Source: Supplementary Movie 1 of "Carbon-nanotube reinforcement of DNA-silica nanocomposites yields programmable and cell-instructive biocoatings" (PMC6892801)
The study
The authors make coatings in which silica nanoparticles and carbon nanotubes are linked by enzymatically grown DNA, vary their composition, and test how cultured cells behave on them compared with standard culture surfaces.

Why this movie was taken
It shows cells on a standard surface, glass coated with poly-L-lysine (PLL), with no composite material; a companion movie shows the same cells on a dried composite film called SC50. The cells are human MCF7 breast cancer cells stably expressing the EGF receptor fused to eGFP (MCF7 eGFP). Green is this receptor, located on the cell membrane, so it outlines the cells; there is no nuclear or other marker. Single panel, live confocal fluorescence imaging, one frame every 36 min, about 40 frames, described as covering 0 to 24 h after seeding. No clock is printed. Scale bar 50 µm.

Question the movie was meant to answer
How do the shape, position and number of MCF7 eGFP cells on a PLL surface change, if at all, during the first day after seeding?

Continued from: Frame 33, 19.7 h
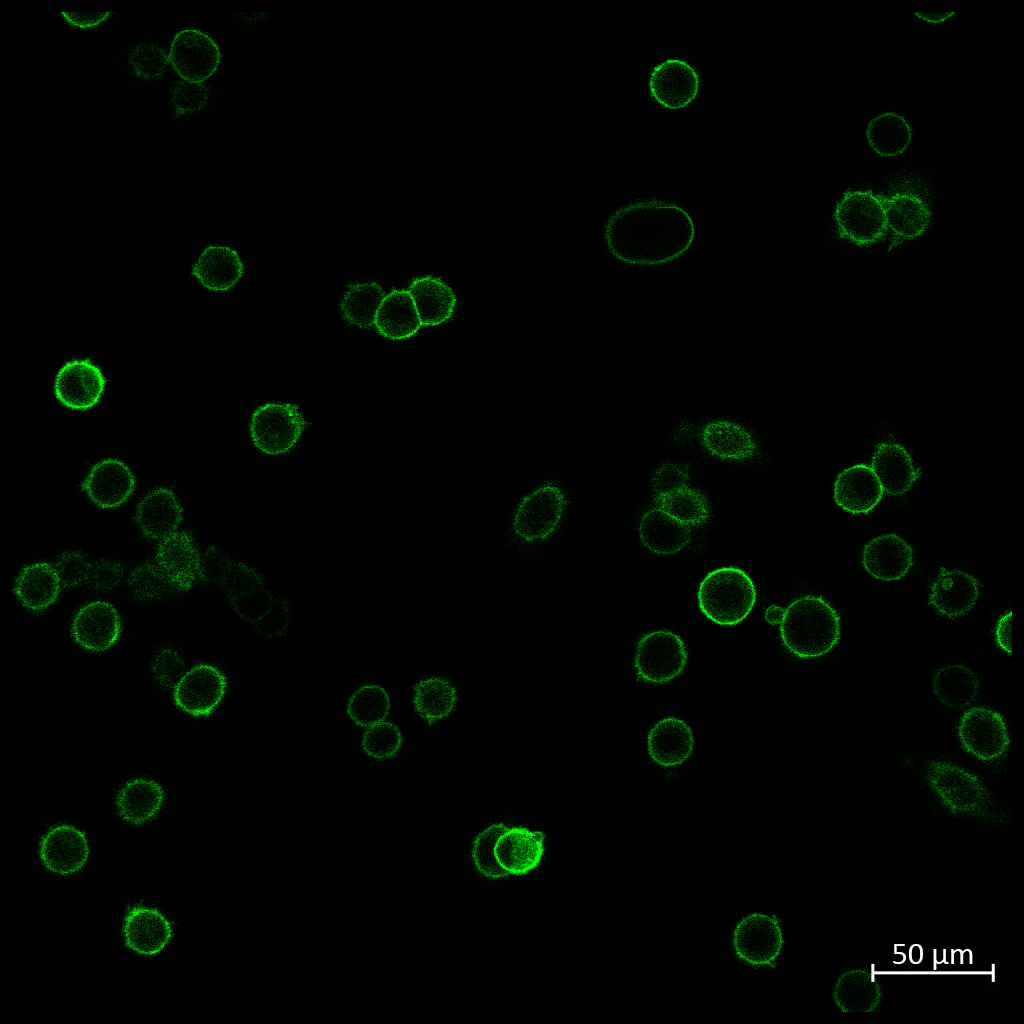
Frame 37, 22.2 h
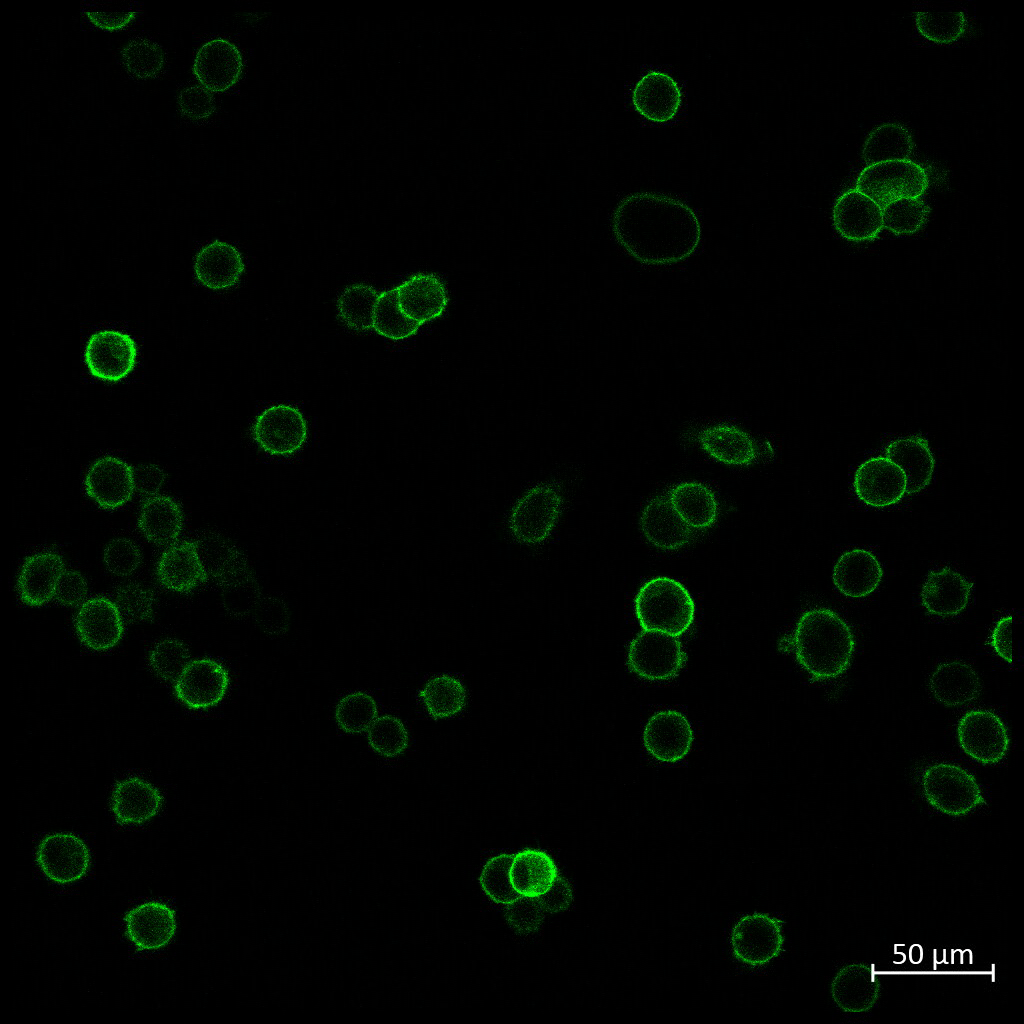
The cells are still trading grip on the glass for grip on one another. After leaving its vesicle-bearing partner, the large bright cell reached a new neighbour by 20.3 h. Their contact then flattened, probably through cadherin adhesion, and the bright cell swung over the neighbour by 22.2 h without letting go. On the upper right, a cell came into the optical plane by 20.3 h, bridging a pair and a solitary cell, then widened from about 22 to 28 µm over the pair. That looks like spreading over cells, not glass, although sectioning at a new level could exaggerate it.

Not every touch holds: a cell below the right-hand pair touched it at 20.3 h and was free by 20.9 h. The lower-right spindle cell meanwhile shortened into a smoother oval.

The presumed daughters stay paired and about 17 µm wide. The bright overlapping cell remains partly outside its neighbour, still arguing against completed engulfment. Two dim, roughly equal cells, about 14–15 µm wide, appeared beside it by 22.2 h; since a larger cell had gone from view here, they could be its daughters, born outside the plane, but arrival of two neighbours fits as well. The vacuolated cell's outline is rounder, about 35 by 29 µm, and still nearly empty. I see no new convincing division.

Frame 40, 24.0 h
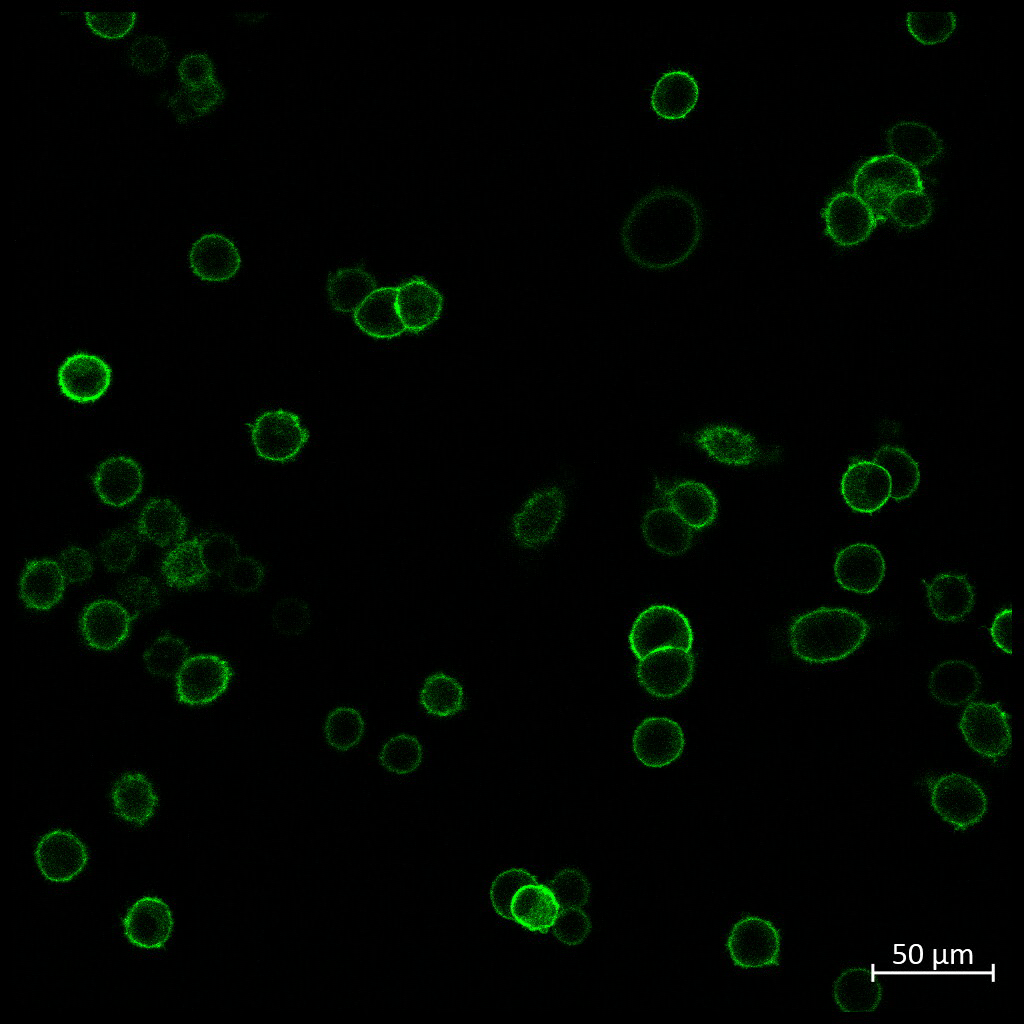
After a day on polylysine, these cells have still not spread broadly; their adhesion is mainly to one another, and even that is reversible. The large bright cell tightened its contact: their shared membrane curved sharply between 22.8 and 23.4 h, and by 24.0 h it caps its neighbour, probably through unequal cortical tension, without enclosing it. The presumed daughters did the opposite, parting by 22.8 h, nearly meeting at 23.4 h and lying roughly 8–9 µm apart by 24.0 h. No membrane bridge is visible, so abscission, if they are sisters, is probably complete.

At the upper left, a smooth cell about 20 µm wide shrank and became angular by 22.8 h, and by 23.4 h small bodies lay in its place, a round one of about 13 µm and an irregular one, beside its dim neighbour. This may be another division or the cell breaking up; no nuclear or death marker decides.

The vesicle-bearing cell's small EGFR-lined body rounded up at 23.4 h and was gone by 24.0 h, reabsorbed, shed or out of plane, while the cell lengthened to about 32 µm. In the upper-right cluster, the widened cell stretched to about 32 µm at 23.4 h, then domed up again, so its flattening was temporary. The vacuolated outline is dimmer and nearly circular.

Nearly 60 profiles are visible, against just over 40 initially. One convincing division and a few unproven candidates explain only part of the gain; settling or entry into the plane probably supplies the rest.

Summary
These MCF7 cells hold to polylysine weakly. Polylysine binds cells by charge rather than through a specific integrin ligand, so actin-driven spreading probably depends on adsorbed or secreted matrix; human fibroblasts likewise attached to polylysine without spreading or migrating (PMC5823655). EGFR-eGFP outlined mostly round cells at 0 h, some with ruffles, tufts or spindle shapes, and faint fringes around a few central cells at 0.6–1.2 h had largely shrunk by 3.1 h. By 6.2 h many had withdrawn their processes. Probing resumed in a few cells around 6.8–12.3 h, but broad spreading never followed.

Cells instead joined, capped and released one another. The bright trio parted by 7.4 h, small clusters gathered around 17.2 h, and one large bright cell left its partner after 19.1 h, then joined another by 20.3 h and capped it by 24.0 h. Cadherin adhesion and cortical tension probably govern these contacts.

One cell became vacuolated and was a nearly empty shell by 19.7 h. The vesicles at 12.3 h did not establish death, since an intact cell lay there by 12.9 h. One probable division appeared at 19.1 h, and the presumed daughters separated by 22.8 h. Other large smooth cells gave way to smaller bodies around 6–7 h, at 16.0 h (two cells) and at 22.8–24.0 h, but these remain candidates.

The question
The movie answers partly. Shape is clearest: cells begin round or briefly ruffled, become smoother by 6.2 h, and remain mostly round at 15.4, 19.7 and 24.0 h, with a few ovals and spindles. In the companion SC50 movie, many cells of the same line had spread and packed into angular islands by about 9 h, so rounding is not simply how this line behaves in its first day. Positions change unevenly: several solitary cells stay within about 15 µm of their starting places, a few within 5 µm, while others travel tens of micrometres and exchange neighbours. Active crawling cannot be separated from drift. Visible profiles rise from just over 40 at 0 h to nearly 60 at 24.0 h. One convincing division (18.5–19.1 h) and several candidates show that some cells probably multiply, but settling or entry into the plane probably supplies much of the gain. A single section without a nuclear marker may miss thin lamellae and divisions out of plane.

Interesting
1. Two cells with strong internal EGFR at 0 h diverged. One became vacuolated and swelled from about 20 to over 30 µm; the other ended with a bright rim and dimmer interior. This could mean failed versus recovered membrane trafficking. The divergence is clear, its cause uncertain. Endosome and lysosome markers, a viability dye and surface-only EGFR labelling would test it.

2. Growth may continue without spreading. Most tracked solitary cells widened by roughly 10–30% while staying round, and the cell that divided widened from about 18 to 21 µm before splitting at 19.1 h. The other large cells that gave way to smaller ones were also about 20 µm wide, so division may follow growth to that size. Confidence is moderate: focal drift or osmotic swelling could contribute. Volumetric imaging with a FUCCI cell-cycle reporter would test this.

3. Curved, entosis-like contacts formed repeatedly, but the trio's released by 7.4 h with the cell intact, and a capping cell lost from view by 13.5–14.2 h was probably the one that re-emerged beside its partner by 17.2 h. This suggests reversible tension imbalance rather than committed engulfment. I am fairly sure of the trio's release, less so of the mechanism. E-cadherin and myosin reporters, z-stacks, and ROCK inhibition or added fibronectin would test it.

